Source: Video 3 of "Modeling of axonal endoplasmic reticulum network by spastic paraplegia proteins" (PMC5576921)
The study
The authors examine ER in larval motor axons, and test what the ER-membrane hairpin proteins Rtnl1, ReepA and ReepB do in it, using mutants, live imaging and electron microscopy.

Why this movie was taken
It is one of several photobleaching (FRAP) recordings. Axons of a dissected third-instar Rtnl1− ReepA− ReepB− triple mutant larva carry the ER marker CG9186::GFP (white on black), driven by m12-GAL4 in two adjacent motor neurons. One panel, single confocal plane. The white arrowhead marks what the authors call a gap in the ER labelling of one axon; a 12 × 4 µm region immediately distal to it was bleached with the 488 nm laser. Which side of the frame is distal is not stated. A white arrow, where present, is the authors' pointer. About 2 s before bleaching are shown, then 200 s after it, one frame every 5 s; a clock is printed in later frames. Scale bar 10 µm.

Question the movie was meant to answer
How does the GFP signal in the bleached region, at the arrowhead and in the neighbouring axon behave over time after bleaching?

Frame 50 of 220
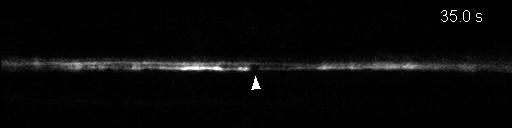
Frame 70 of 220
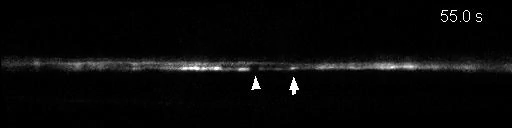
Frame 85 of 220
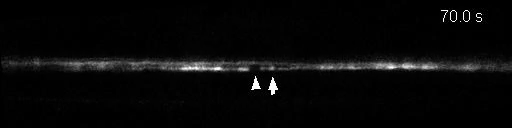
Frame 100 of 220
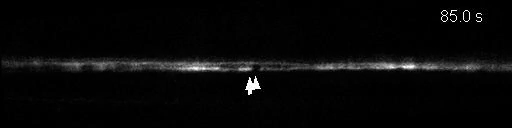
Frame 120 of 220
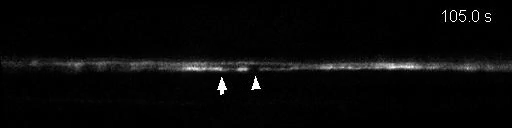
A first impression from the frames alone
A marker-bearing packet travels retrogradely and apparently crosses a gap that otherwise blocks refilling. Seen: a compact CG9186::GFP spot leaves distal ER after 40 s and moves toward the gap in every frame. It sits at the distal lip at 80 s and is gone from there at 85 s, when proximal ER extends slightly into the gap. A maximum then continues proximally to 130 s. By the authors' arrow this is roughly 20 µm in 90 s, about 0.23 µm/s. The gap is dark before and after. Inference: membrane, or a marker-carrying droplet, can be carried along the axon cytoskeleton between ER stretches that do not visibly exchange marker. A very thin tubule guiding a swelling would look the same. Crossing between 80 and 85 s was not sampled.

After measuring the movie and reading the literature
Moving ER-marked particle crosses an axonal ER gap
In one fly motor axon whose endoplasmic reticulum (ER) is broken by a small gap, one bright particle carrying an ER membrane marker moves toward the cell body and passes the gap, although the marker in the surrounding ER does not visibly spread across it; the authors report this themselves.

One event is at issue: one particle, in one axon, in one movie. It is real. A compact CG9186::GFP spot enters the bleached stretch from distal ER and runs toward the cell body (the paper labels left as proximal). I tracked it from 20 to 130 s over about 26 µm at 0.23 µm/s. Mirror-direction and row-shuffled controls give no such path, and the proximal half is significant alone, although its signal is weak in four of nine frames. The distal fit predicts where the spot appears beyond the gap to within about 0.7 µm. It is at the distal lip at 80 s and the proximal lip at 85 s; no frame catches it between. Its row is that of the gapped axon.

The gap stays near background and does not let ER marker through visibly. Bleached ER beside it recovers to about a third of its starting value or less, while the neighbour axon at the same place reaches about 0.78; fading or focus explains part of this, since the same axon also dims proximally.

What the spot is remains untested. No droplet, autophagosome, luminal or microtubule marker is present, and no motor was disrupted, so dynein is background knowledge for retrograde cargo, not a result. I tried to ask whether the spot keeps its own marker while crossing bleached ER. The answer is unclear: its peak rises by 39±14%, but its integrated signal falls by 24±10%, close to the 21±8% fall in local ER. This does not separate a free carrier from a swelling on a tubule too thin to see. I favour a carrier at about 75%. The spot slows beside the gap, but also once far from it, so I claim no effect of the gap on movement.

It did not repeat: 0 of 3 other movies show a comparable thin track. The authors also report one crossing, with 8 gaps imaged, and show retrograde puncta in wild-type and mutant axons without gaps.

The finding is not new. Video 3 is titled for it, its kymograph is in Figure 5-figure supplement 1C, the Results say the punctum crossed 'without pausing, implying that microtubule-based transport was intact', and the Discussion uses it to argue that broken ER does not directly prevent transport. My speed fits their 'around 0.3 µm/s'. Figure 7 shows EM gaps but no such particle. Mobile ER puncta and ER-containing autophagosomes in neurons are described elsewhere. I score it low.

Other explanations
1. A swelling or packet sliding on an ER tubule too thin to see: 20%. For: the paper itself allows that 'thin ER' may be missed in EM; spot flux falls with local ER. Against: no visible refilling across the gap. Not excluded.
2. Two unrelated events, the spot ending at the distal lip and a proximal maximum arising from proximal ER: 3%. For: nothing is sampled inside the gap; proximal signal weak in places. Against: aligned position, equal speed, no comparable proximal track clear of the passage.
3. Travel in the neighbouring axon or glia: 2%. Against: its row is that of the gapped axon.
4. Noise, compression or drift: below 1%. Against: shuffle and mirror tests; most ER features stay fixed.
Identity, untested: lipid droplet (CG9186 is a lipid-droplet protein and its mammalian ortholog LDAH moves from ER to droplets), ER-containing autophagosome, detached ER vesicle.

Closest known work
Nearest: PMC5576921 (source, opened): the same event in the same movie, plotted and interpreted the same way. Left as new: only the track statistics and step speeds, which do not change the conclusion.
PMC7025499 (same group's review, passages opened): anterograde and retrograde ER transport on a stable axonal network, citing the source; no gap crossing in the passages read.
PMC7112762 (passages opened): mobile ER-derived puncta separate from the ER network, including in dendrites; not axons with ER gaps.
PMC10940164 (passages opened): ER-phagy receptor puncta travel with LC3 in human neuron axons, and ER lies inside autophagosomes in projections; no ER gaps.
PMC11455953 (passages opened): REEP1-4 in an ER-derived vesicular compartment; the fly here lacks its REEPs.
PMC10072275 (passages opened): Rtnl1 loss at terminals with the same marker protein (Sturkopf::GFP); no moving puncta in the passages read.
PMC5457427 (passages opened): LDAH moves from ER to lipid droplets; not neurons.

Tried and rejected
Brightness retention as proof of a separate carrier: rejected on recheck, since amplitude rises but flux falls about as much as local ER.
Slowing specific to the gap: rejected, since a step as slow occurs at 35-40 s away from it. It therefore does not contradict the authors' 'without pausing'.
A second retrograde event (bright patches at x about 425 to 370 px, 80-135 s, about 300 px near 160 s, and a spot in the upper axon near 170 s): broad patches, no tested track, not claimed.
Later reports of a particle crossing an axonal ER gap: none found, but the searches covered only open titles and abstracts.

